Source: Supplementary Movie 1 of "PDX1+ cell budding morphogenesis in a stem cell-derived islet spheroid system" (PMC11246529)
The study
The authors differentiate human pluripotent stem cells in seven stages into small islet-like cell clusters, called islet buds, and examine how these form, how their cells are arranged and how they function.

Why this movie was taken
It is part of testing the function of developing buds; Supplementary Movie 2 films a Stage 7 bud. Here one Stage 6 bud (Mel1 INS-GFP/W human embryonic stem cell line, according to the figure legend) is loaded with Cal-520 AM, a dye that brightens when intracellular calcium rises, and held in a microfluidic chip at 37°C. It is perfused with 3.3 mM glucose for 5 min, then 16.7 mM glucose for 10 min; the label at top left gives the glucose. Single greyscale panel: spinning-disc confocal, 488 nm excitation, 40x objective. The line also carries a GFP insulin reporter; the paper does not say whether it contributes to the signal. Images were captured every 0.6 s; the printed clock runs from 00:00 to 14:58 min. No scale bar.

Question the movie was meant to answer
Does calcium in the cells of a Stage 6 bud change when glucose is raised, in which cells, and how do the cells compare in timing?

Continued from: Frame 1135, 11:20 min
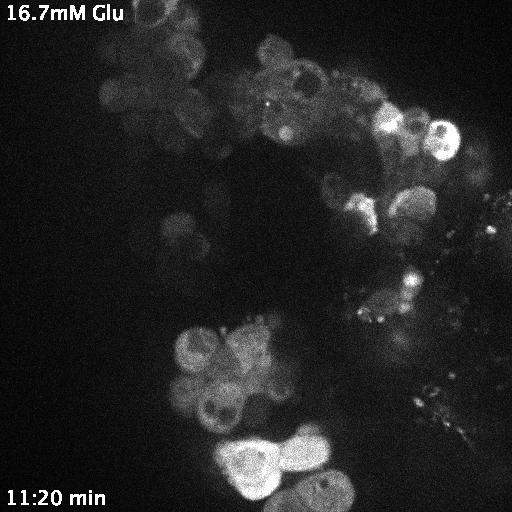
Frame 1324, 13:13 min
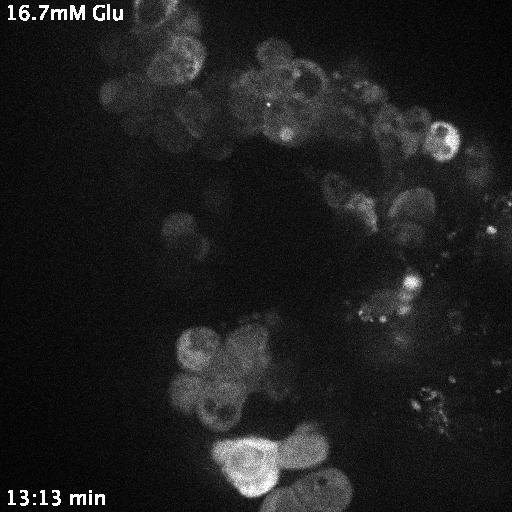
The bud settles toward its quietest stretch since 09:00, but one more front crosses it first. At 11:47 a cell in the outer group beyond the strand flares, then the dome-shaped cell inside the edge chain and the small cell touching it at 11:53, then the small adjoining pair and the long-active cell's partner at 11:56, and the cell beneath and faint lower cells by 12:00. The vacuolated group stays level. This order over about 13 s suits slow relay better than chance. The small cell by the dome clears more slowly than its neighbour, suggesting different pumping or residual entry.

By 12:36 most upper cells are low, perhaps because calcium-activated potassium channels or store refilling impose a pause. The round, inclusion-bearing and flank cells are still well above their 3.3 mM level, so a small group keeps a slowly falling plateau. Bleaching contributes to slow declines and would hide rather than create it.

The blebbed cell dims. One bulge moves away from its surface between about 11:20 and 12:24 and is then lost, while the others remain as faint rings at 13:13. This suggests shedding or persisting blebs, not clear reversal, in a cell that can still lower its calcium.

From 13:01 two touching cells in the outer group fire in turn, and the outermost edge cell re-brightens by 13:13, so local excitability persists.

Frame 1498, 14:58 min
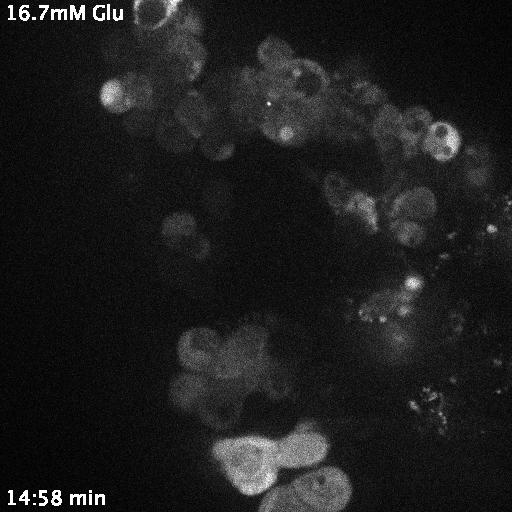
The bud ends with local firing in a few groups: no bud-wide rise like that at 09:00 is seen again by 14:58, and no plateau is shared by most cells. The outer-group pair fades by 13:48, while the long-active cell's partner and the small adjoining pair give a modest rise near 13:40. At about 14:13 an outermost cell on the strand's side begins to flare, and by about 14:20 the dome-shaped cell and its small partner fire together, as at 11:53. By 14:40 two neighbours of the outermost cell have joined it. They are low again by 14:58, while it stays raised. This order again suits a slow relay by weak coupling or paracrine signals.

The outermost edge cell stays bright throughout, so its calcium entry probably persists or clearance is slow. Below, the inclusion-bearing and large cells return to rest, while the round cell is still nearly twice its 3.3 mM level.

Overall, these cells are excitable and intermittently coordinated at both glucose levels. A few lower cells behave as if recruited by glucose, but the bud as a whole does not. In the companion Stage 7 bud, most of the cell area rises about a minute after the switch and stays raised for many minutes, so this Stage 6 bud fits immature metabolic coupling, with only one bud filmed per stage.

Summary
This Stage 6 bud is a group of excitable, still-maturing endocrine cells. In mature beta cells, glucose-derived ATP closes KATP channels, calcium enters through voltage-gated channels and gap junctions align neighbours. Here, Cal-520 shows that many cells fire without high glucose. At 3.3 mM, activity spread from the dome-shaped cells at 00:48 through the edge chain to the strand and the lower pair by 01:17, when about two thirds of the cells were raised. After the label changed at about 05:00, such staggered events continued (05:07, 07:31 to 07:48, 10:08 to 10:26, 11:47 to 12:00). The round, inclusion-bearing and flank cells, silent at 3.3 mM, began firing from 05:45 and held about two to three times their low-glucose signal after 10:30. The large upper cell stayed near saturation from 07:26 to 08:58 and formed bulges. A nearly bud-wide transient appeared at 09:00, but a probable recording break there, as at 03:00, hides its speed and start. Most of the bud formed no lasting plateau.

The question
The movie answers partly. Calcium changes under high glucose, but the edge chain, strand and lower pair also fired at 3.3 mM, so their activity is not evidence of a glucose effect. The best candidates are the three lower cells that were silent for five minutes at 3.3 mM, then fired and stayed raised, followed by the large upper cell's prolonged rise. Published stem cell-derived islets contain both kinds of cell, some oscillating at low glucose and some quiet until glucose rises (PMC9287162). Timing is mostly a spread over about 5 to 20 s, sometimes with groups firing within two to four seconds. The 09:00 event may reflect glucose or a disturbance around the break. In the companion Stage 7 bud, most of the cell area rose about a minute after the switch and stayed raised for many minutes. Cell types cannot be assigned, there is no return to low glucose, and each stage is one bud.

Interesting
1. The small lower pair and the edge chain fired within 5 s of each other in half of the pair's flares (9 of 18), where about 3 would be expected by chance, at both glucose levels. I am confident that they are linked but not how: gap junctions through unseen cells, a paracrine signal or a shared disturbance could do it. Fast volumetric imaging with connexin-36 and purinergic blockers would separate these.

2. The round, inclusion-bearing and flank cells were silent at 3.3 mM and became active at 16.7 mM, and the inclusion-bearing cell rose within seconds of the long-active cell near 06:00, 06:55, 07:47, 09:00 and 10:19. My confidence in the recruitment is moderate. A longer baseline, a return to 3.3 mM, diazoxide and hormone staining of the same cells would test whether they are glucose-responsive beta-like cells.

3. The large upper cell formed bulges late in its prolonged calcium rise (08:40). They persisted as calcium fell, and one moved away from the surface (11:20 to 12:24). This could be calcium-driven blebbing or shedding, though dye loading, light stress or focus could contribute. My confidence is low to moderate. A membrane marker, a viability dye and a calcium-channel blocker would help.

